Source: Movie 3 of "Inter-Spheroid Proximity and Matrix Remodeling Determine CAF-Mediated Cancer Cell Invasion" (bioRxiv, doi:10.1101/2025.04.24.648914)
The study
The authors embed spheroids of human MCF7 luminal breast cancer cells and of 19TT breast cancer-associated fibroblasts (CAFs, hTERT-immortalised) in a 3D collagen-I gel (3 mg/ml) and film them live, to test how CAFs affect the cancer spheroid and the matrix.

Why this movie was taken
It is the case where one CAF spheroid and one MCF7 spheroid start less than 200 µm apart; other movies show an MCF7 spheroid alone or a pair set farther apart. No inhibitor is mentioned for this movie. Red: mCherry in MCF7 cells. White: H2B-GFP in the CAFs, a nuclear label, so CAF cell bodies are not marked. Green: collagen fibres by confocal reflection. Single merged panel; whether it is one plane or a projection is not stated. The printed clock runs from 0 to 48 h; 0 h is the first imaging after the collagen gelled. 49 frames suggest about 1 h per frame, although the methods say 2 h. Scale bar unlabelled, probably 100 µm.

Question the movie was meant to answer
How do the two spheroids and the collagen around them behave over 48 h when the spheroids start close together?

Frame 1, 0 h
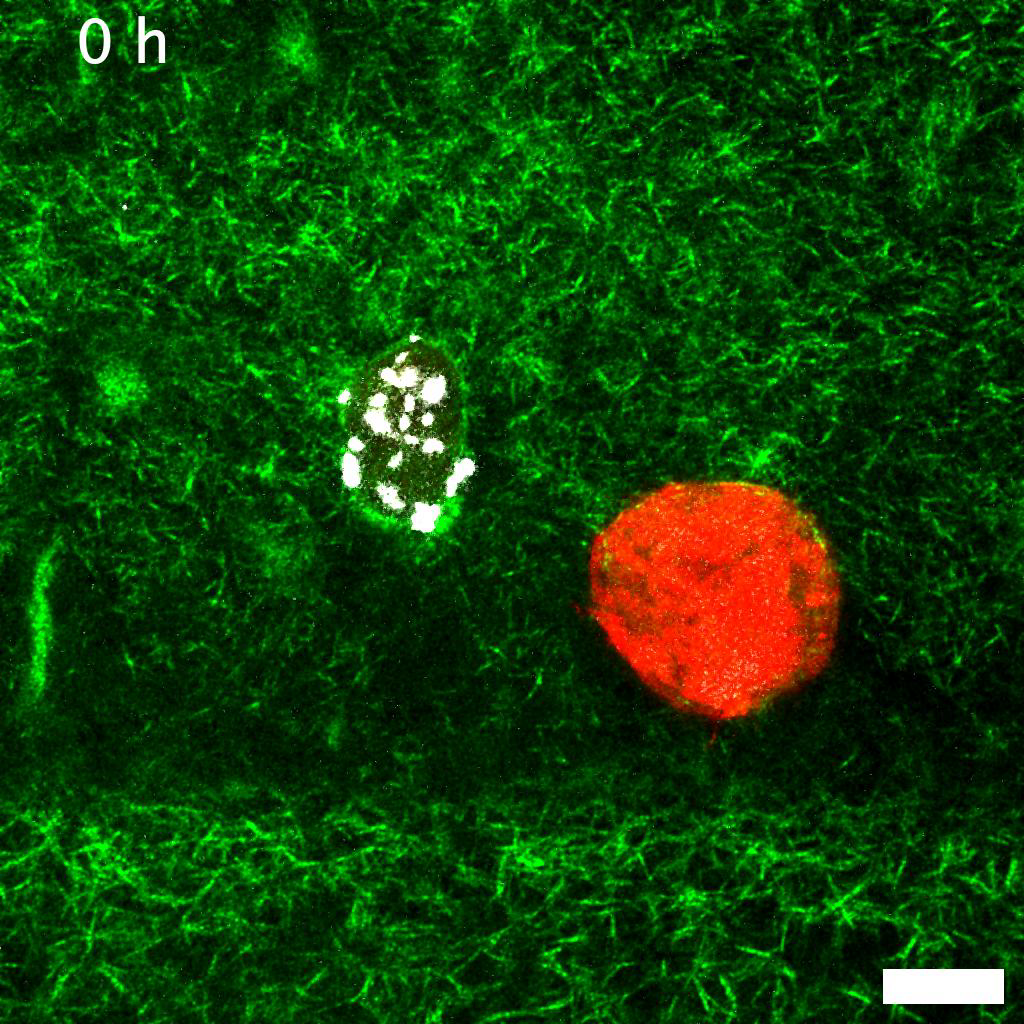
Two tissues share a collagen-I network they can both pull on. MCF7 cells are luminal epithelial cancer cells that, in other work, hold together through E-cadherin junctions and invade collagen poorly on their own. CAFs are contractile mesenchymal cells: they typically grip fibres through integrins, pull with actomyosin and can cut collagen with proteases. Because fibrous collagen carries tension over long distances, CAFs could compact and align the matrix, giving cancer cells stiff tracks, or reach the tumour and act on it by contact or secreted factors. Starting the pair close together tests how strongly that coupling works.

At 0 h the two are still separate. The MCF7 spheroid is compact and smooth-edged, about 200 µm across if the bar is 100 µm, with only a couple of hair-thin mCherry-positive projections, so collective invasion has not begun. The CAF spheroid is smaller, and its H2B-GFP nuclei remain clustered, some at the rim; any protrusions would be invisible with a nuclear label. Collagen between them, a gap of roughly 120 µm, is short-fibred with no obvious bridge. Brighter collagen reflection hugs the CAF edge, possibly early pulling during gelation, though reflection from the cells could contribute. Patchy fibre density elsewhere probably reflects uneven gelation or imaging depth.

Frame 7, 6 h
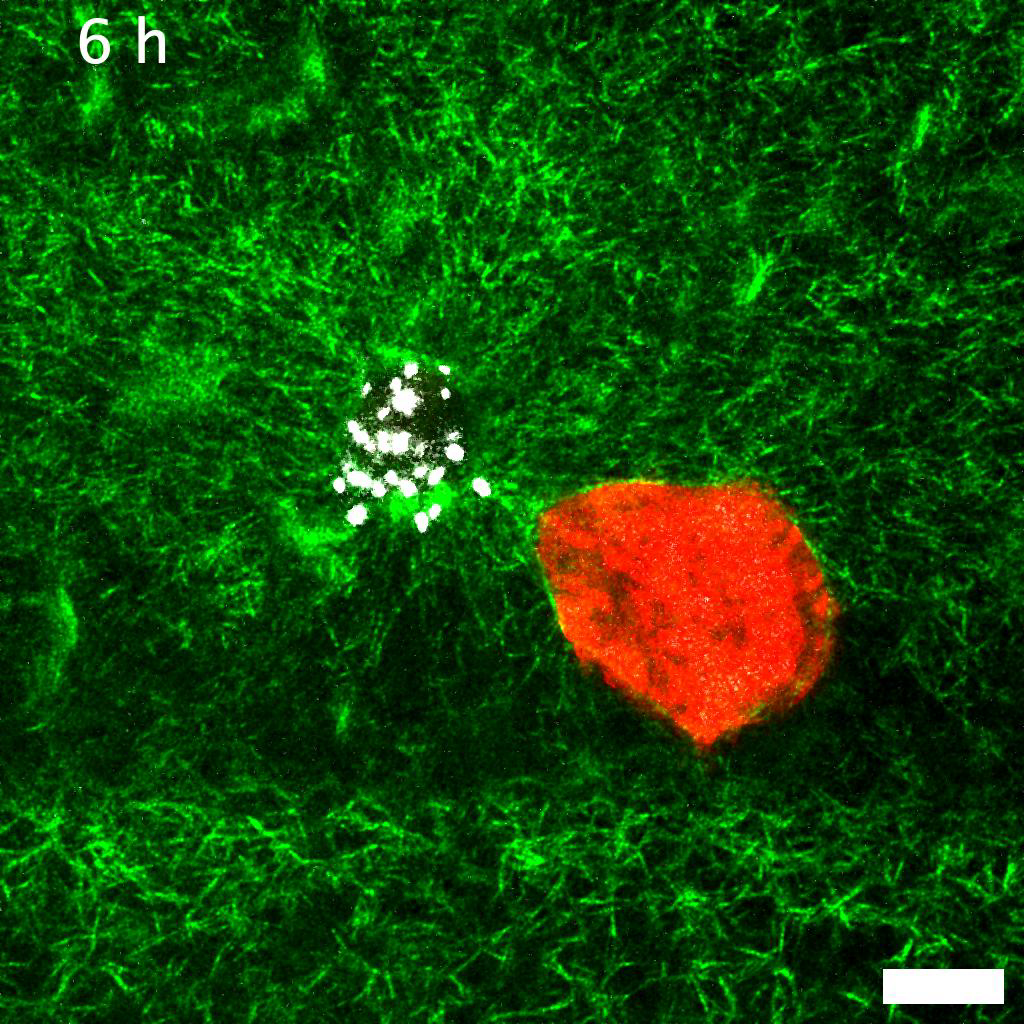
The CAFs are contracting the gel, and that tension is already deforming the tumour. Collagen around the CAF spheroid turns from short and disordered to radial within the first 1–2 h, and dense collagen patches on its far side move inward. The fibres at the bottom of the field barely move, so this is real matrix displacement rather than stage drift. The speed suggests actomyosin pulling through integrins, with little need for new matrix.

The MCF7 spheroid's CAF-facing edge advances steadily by about 40 µm before slowing after 5 h, while its far edge stays put. It is therefore stretched rather than carried along, forming a blunt corner where collagen has brightened across a gap now roughly halved. Its margin stays coherent, so cell junctions probably hold; active MCF7 crawling could contribute. The second point, opposite, where a thin projection began, may be an adhesion to the gel.

CAF nuclei pack downward, and one sits beyond the rim toward the tumour, possibly the first cell leaving.

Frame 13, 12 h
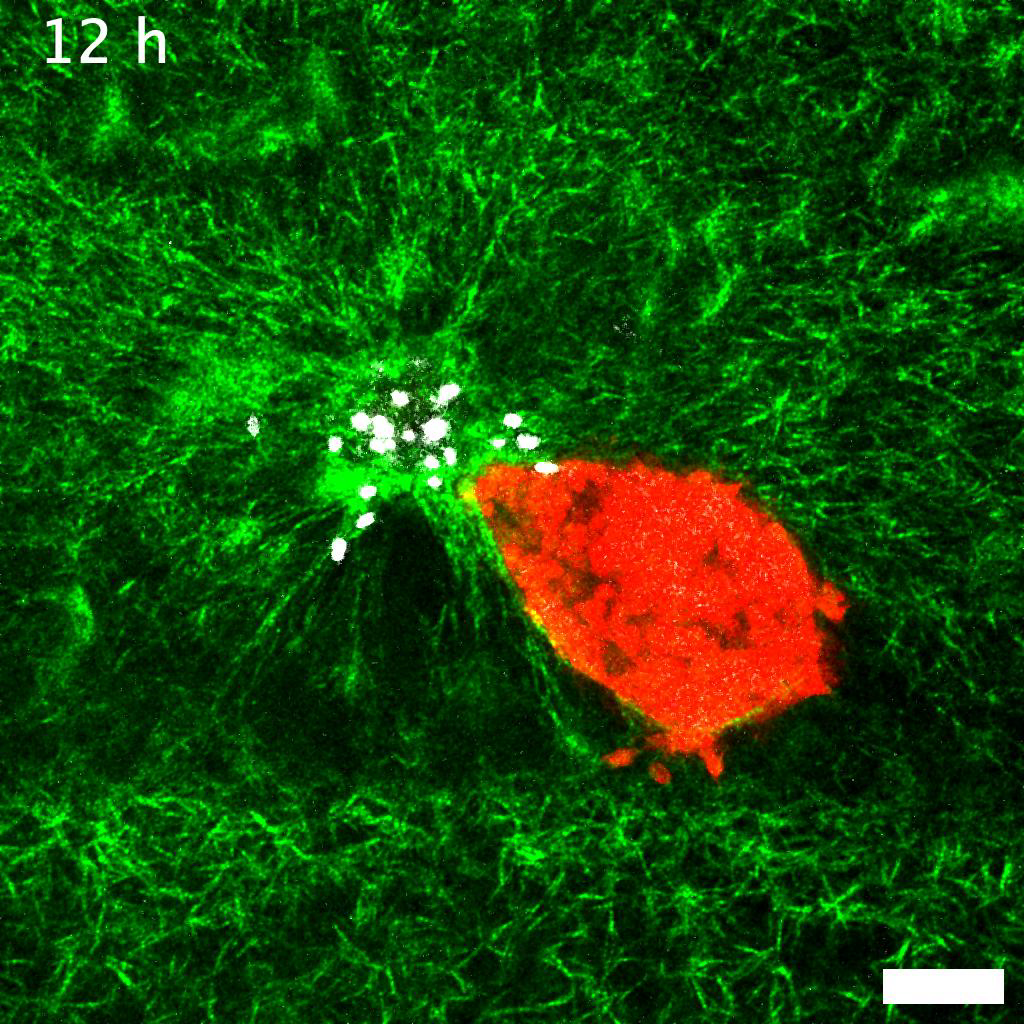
The CAFs now act on the tumour in two ways: they keep hauling on the shared matrix, and individual cells reach the tumour itself. The CAF nucleus that sat beyond the rim arrives at the MCF7 corner by 8 h, then slides along the tumour margin. Others join it nearby by 12 h, while a few leave elsewhere, some along radial collagen strands, as in contact guidance.

The MCF7 tip advances another 60 µm or so, quickest before 8 h, so the earlier slowdown was only a pause. Collagen condenses beneath the CAFs and bundles along the tumour's flank, leaving a fibre-poor pocket between strands; pulling explains this, though proteolysis may contribute.

From about 9 h the smooth MCF7 margin roughens. Buds form mainly on the side away from the CAFs, and by 12 h cell-sized pieces look separate near the end of a collagen bundle, though they may connect out of plane. Contact with CAFs is not needed to start this: in the companion far-pair movie, MCF7 buds also appear at about 8–10 h with no CAF nearby. The MCF7-alone spheroid sprouts later and less, so an intrinsic budding programme, perhaps strengthened by strain or soluble signals, is the simplest reading.

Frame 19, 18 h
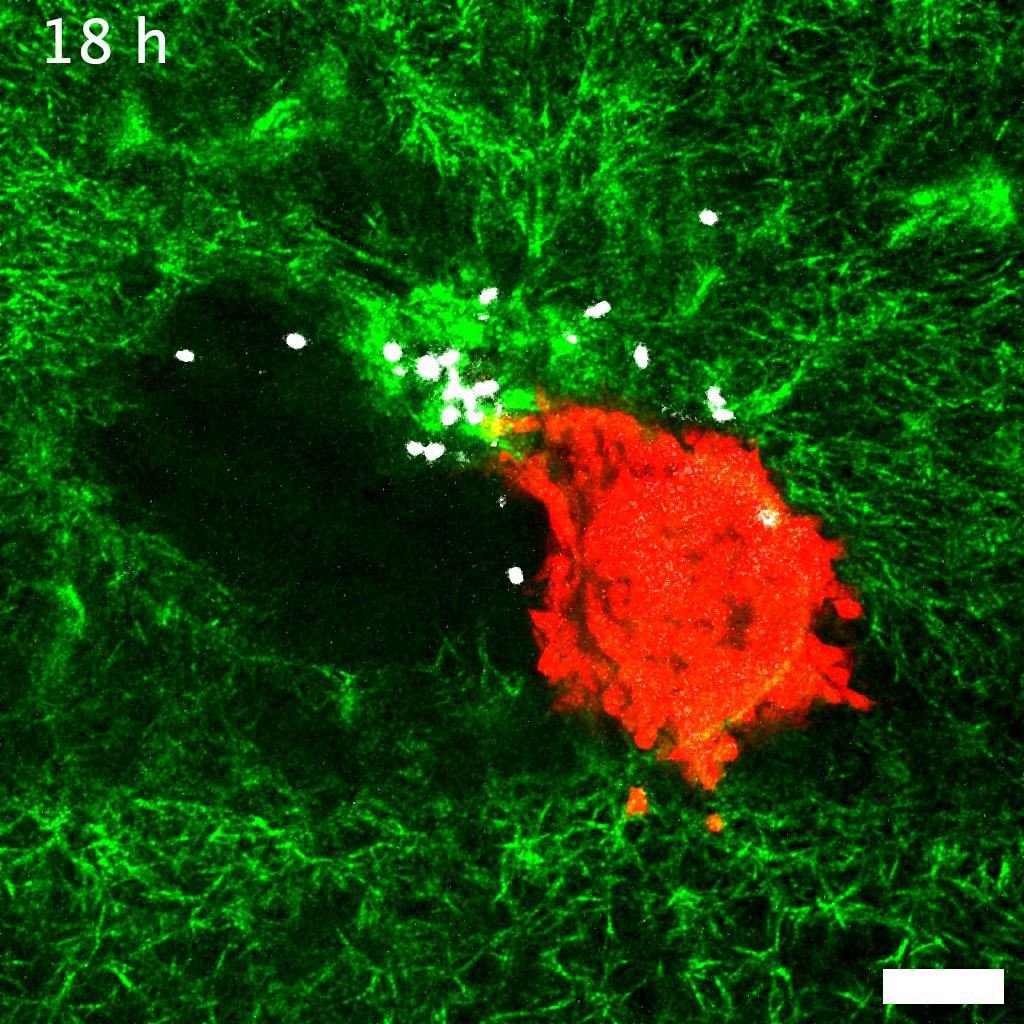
The CAFs' pull appears to tear the collagen that supports them, and the freed CAF–collagen mass recoils toward the tumour and upper matrix. The fibre-poor pocket opens from 13 h as the radial strands below the CAFs and the bundle along the tumour's flank disappear. A second gap opens behind the CAFs by 16–17 h, and the two gaps abruptly merge by 18 h, roughly doubling the cavity in an hour. In that step the compacted collagen behind the CAFs jumps by about 65 µm while the CAF core moves little, which fits rupture under tension. Proteolysis may have weakened fibres first, but in the companion close-pair movie with the MMP inhibitor batimastat a smaller gap still opens behind the CAFs, so MMPs are not strictly required. CAFs in other work also widen matrix gaps by contraction without MMPs [PMC5640679].

The MCF7 spheroid is most stretched at 14 h, then loses its taut spindle shape as its CAF-facing tip draws back slightly and its lower flank bulges where the bundle was lost. The tip frays into strands embedded in CAF-held collagen, and buds now also face the cavity. The two small pieces sit farther out, supporting real detachment.

CAFs disperse along both tumour flanks, one moving down the cavity side where no collagen is visible, probably using the tumour surface. Another nucleus overlaps the tumour, though depth is uncertain.

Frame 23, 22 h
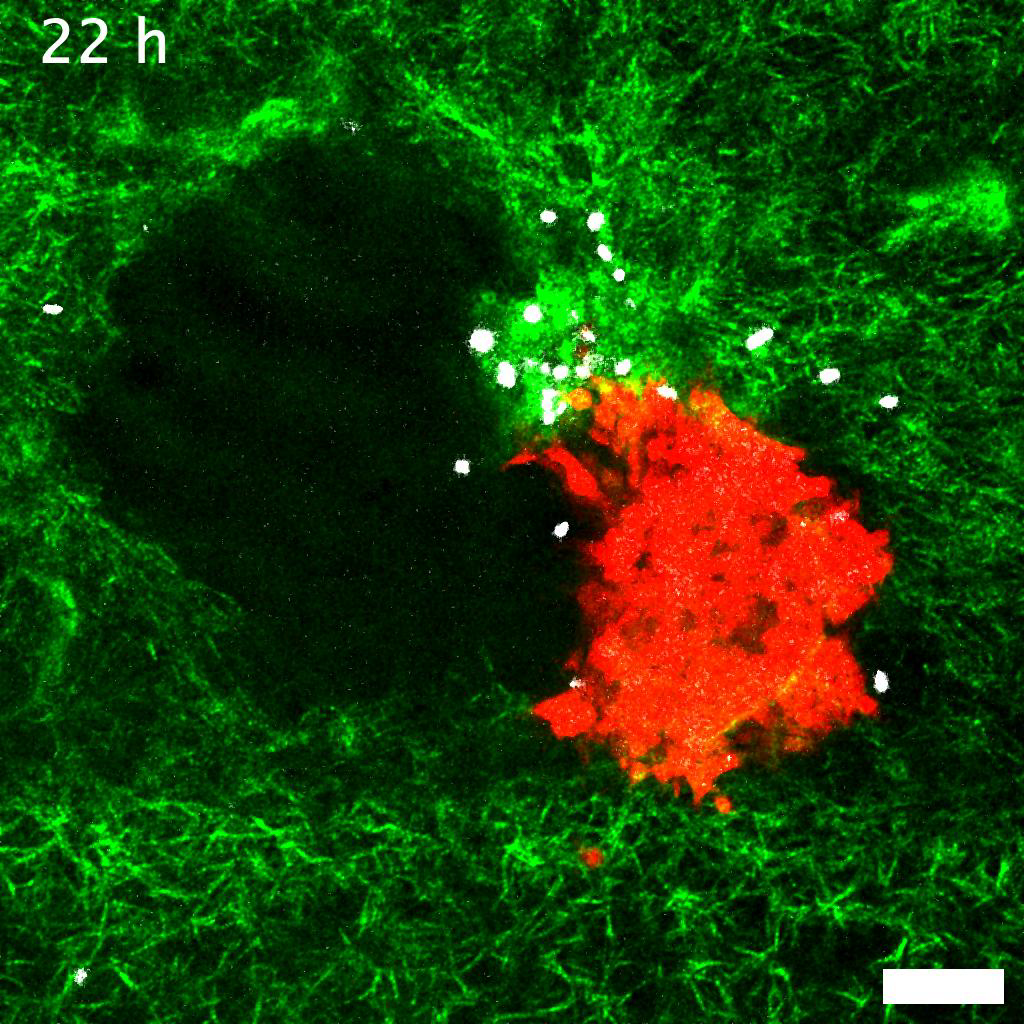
The CAFs lose their last anchorage on the cavity side, and the pair pulls away from it. Collagen strands behind the CAF cluster hold at 19 h and are gone by 20 h. The cluster and its compacted collagen then shift towards the tumour and upper matrix, roughly 85 µm over the interval. The dense patch beyond the cavity barely moves, which fits recoil from a failed tether, with prior proteolysis possible.

The tumour retracts with them and shortens, probably partly relaxing from its stretch. One elongated MCF7 strand loses its hold on CAF-bound collagen by 22 h and ends free in the cavity. Dim mCherry also appears among the CAFs, perhaps a cell or fragment drawn in.

CAFs keep spreading: the nucleus overlapping the tumour crosses to its far edge at about 40 µm/h, while others line up along strands above the cluster.

Of the two tumour pieces, one now touches the tumour again, so only the other still looks detached.

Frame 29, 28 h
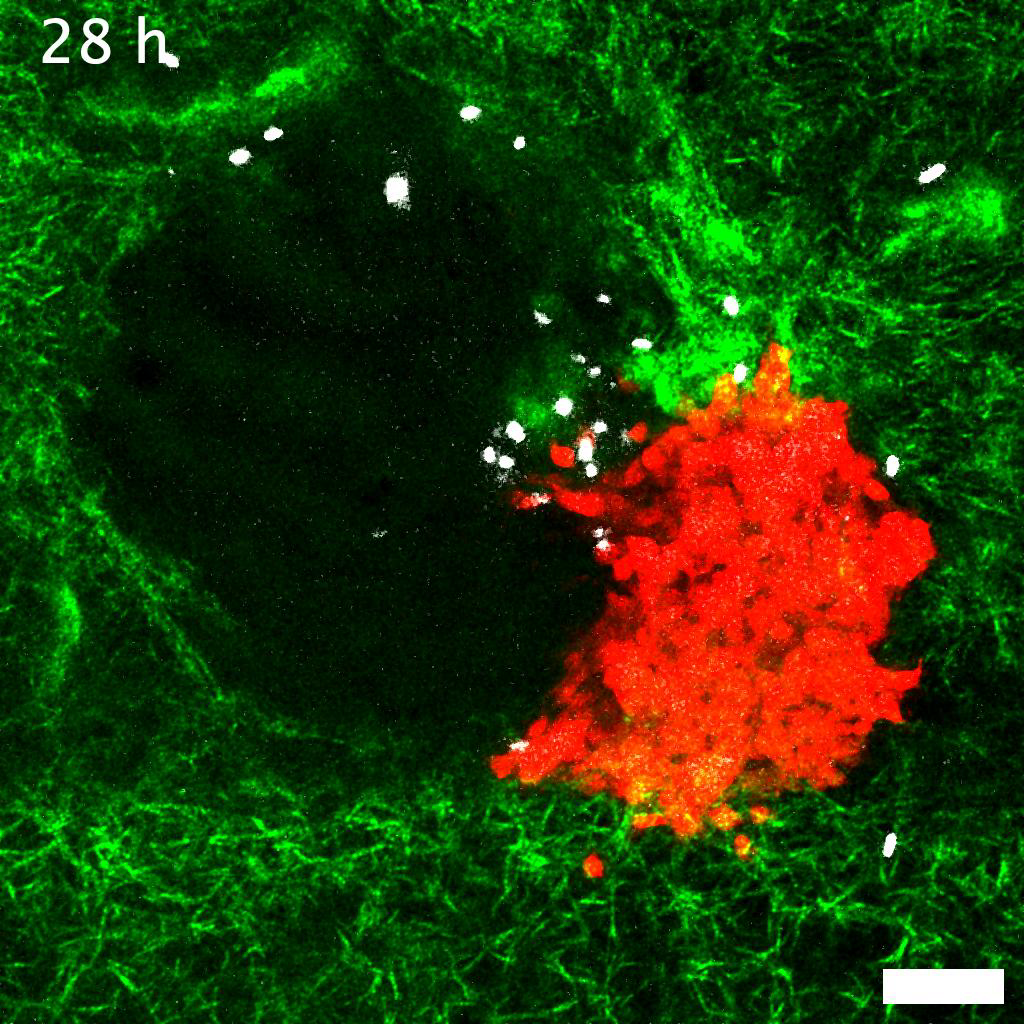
The dense CAF–collagen mass splits, so the CAFs are no longer one contractile unit between tumour and upper matrix. From 24 to 25 h the strands above the CAF cluster thin out and its compacted collagen parts. One piece stays anchored to the tumour and to bundled upper fibres. The other, isolated by 26 h, holds only about three nuclei; most clustered CAFs lie between it and the tumour. By 27 h this piece has moved about 45 µm toward the tumour and dimmed. The unusually large nucleus at its outer edge is gone, and a similar one lies roughly 100 µm away in the cavity; if it is the same cell, that fits recoil from a broken link, but its identity is uncertain. Proteolysis or a shift out of plane could explain the dimming.

Where collagen still connects, MCF7 cells form a pointed tip along it from 25 h. On the cavity side, rounded MCF7 cells now lie among CAFs, apparently loosened from fraying strands. A lower lobe barely moves until 25 h, then advances about 50 µm along the cavity floor, roughly 15 µm/h, once a CAF nucleus reaches its tip. This suggests but does not prove CAF-led movement.

Other CAFs crawl along the cavity's upper rim, away from the tumour, at roughly 40 µm/h. The tumour piece that had touched the tumour again looks separate.

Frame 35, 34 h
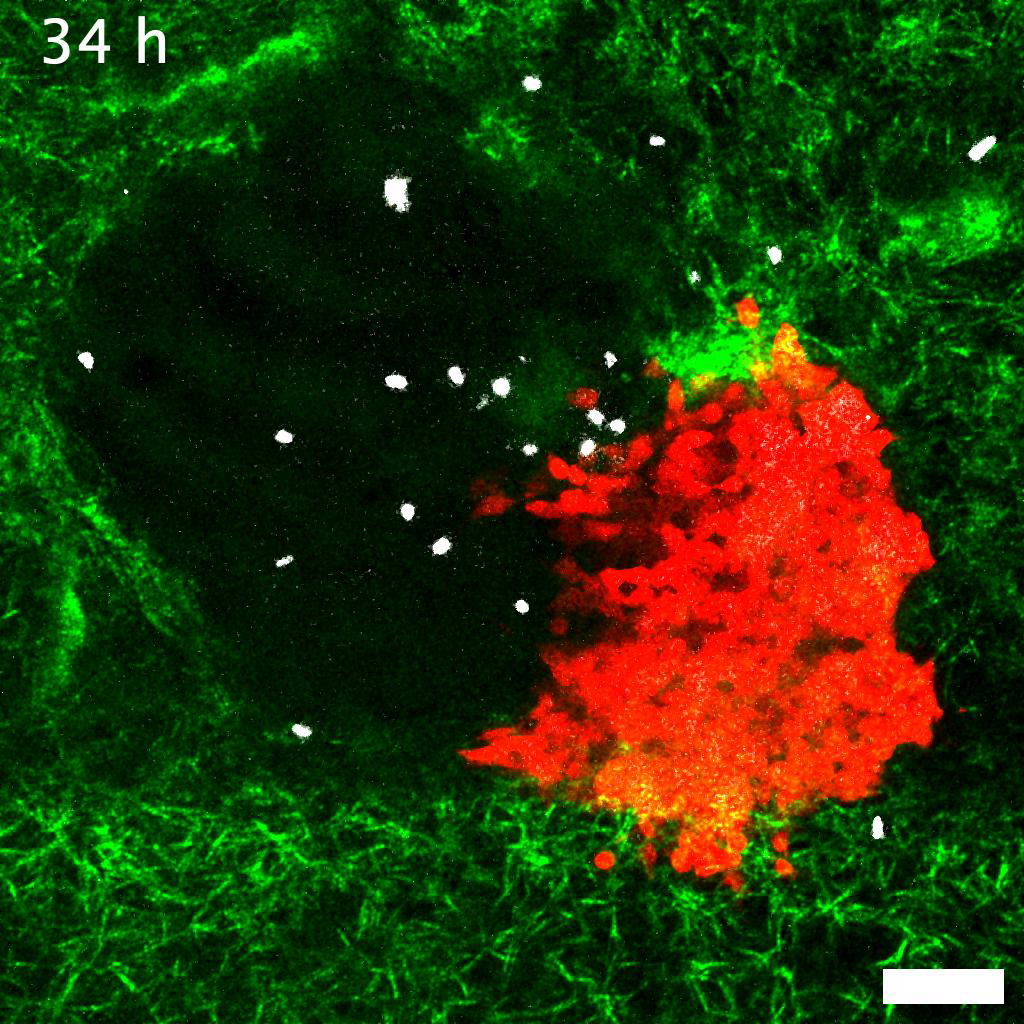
The CAFs now scatter rather than pull as a group, and the MCF7 tissue loosens and spreads with them gone from much of its margin. The former CAF cluster disperses as single nuclei across the fibre-free cavity, so these cells are probably crawling on an unseen surface, such as the dish or collagen outside the plane. The unusually large nucleus in the cavity stays almost still, so that cell is not crawling like the others and may be rounded or dying.

The nucleus at the lower lobe's tip leaves after 28 h and travels about 180 µm by 32 h. The lobe, which had advanced at roughly 15 µm/h while the nucleus sat at its tip, then slows to about 4 µm/h, adding only some 25 µm by 34 h. The CAF does not drag the lobe along, but the slowing fits local help while it was there.

The upper collagen strands thin mainly from 29 to 31 h, leaving a dense patch on the tumour. The tumour tip barely recoils, which fits slackening, gradual proteolysis or a focal shift better than snapping.

On the cavity side, MCF7 cells splay into strands with widening gaps, suggesting weaker cohesion. Below, buds push roughly 40 µm into persisting collagen without adjacent CAF nuclei; MCF7 motility, growth or flattening could contribute.

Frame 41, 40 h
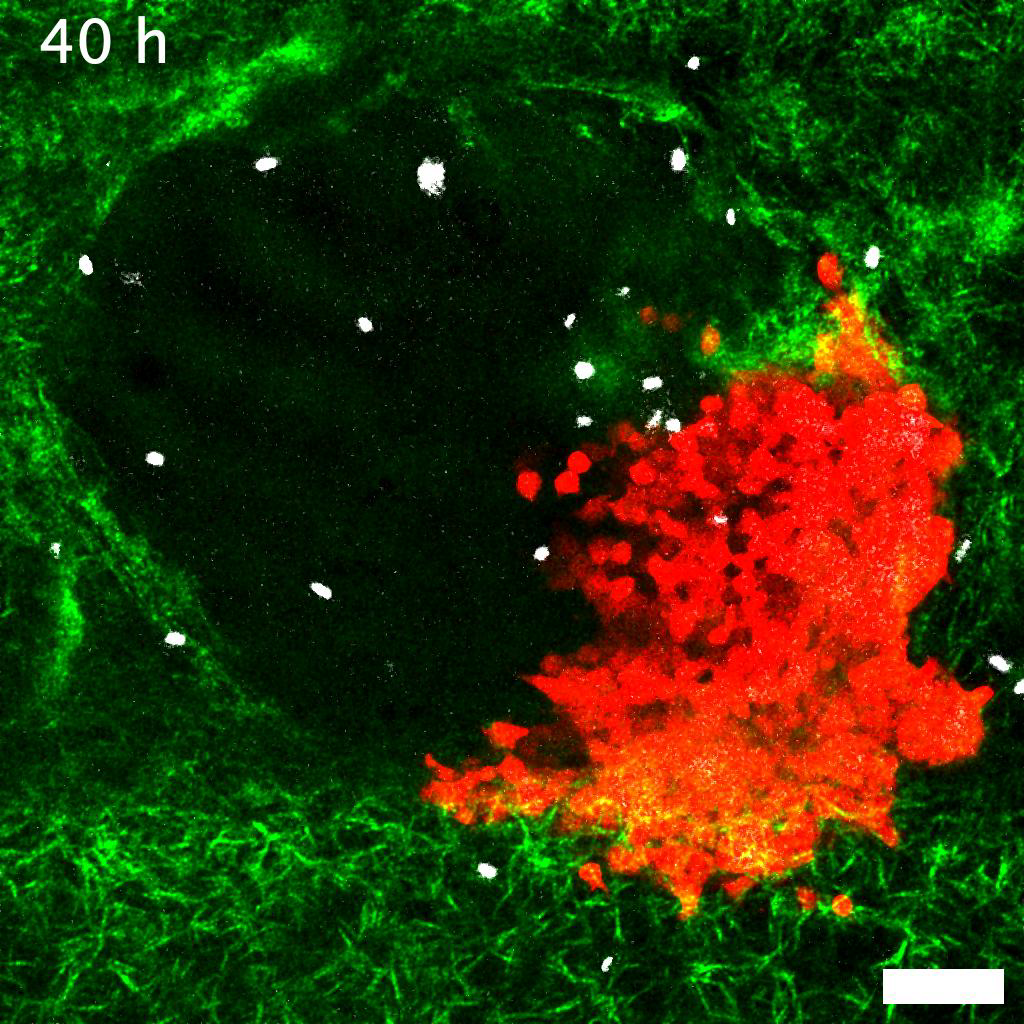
The cavity keeps enlarging as the last collagen bridge above the tumour fails. A fan of fibres still links the tumour's dense patch to the upper matrix at 35–36 h, is largely lost by 38 h, and is replaced by a curved bundle along a receding rim. This fits release under residual tension from nearby CAFs, with proteolysis or a focal change possible. The upper tumour and its few remaining CAFs shift roughly 50 µm away from the cavity, while a new MCF7 tip grows into the displaced patch.

Cavity-side MCF7 strands break up into rounded, separated cells, probably because they have lost both anchorage and cohesion. They keep mCherry, so death is not evident. Where collagen remains, the tumour still sends out pointed buds.

Single CAFs may also help locally: the floor lobe steps forward by about 17 µm from 35 to 36 h as one passes its tip, and another overlaps the opposite lobe as it bulges by about 40 µm, then apparently leaves. The floor lobe also creeps on afterwards with no CAF nucleus at its tip, so such help is not essential, and depth is uncertain. Other CAFs reach the distant cavity wall without visibly pulling it in.

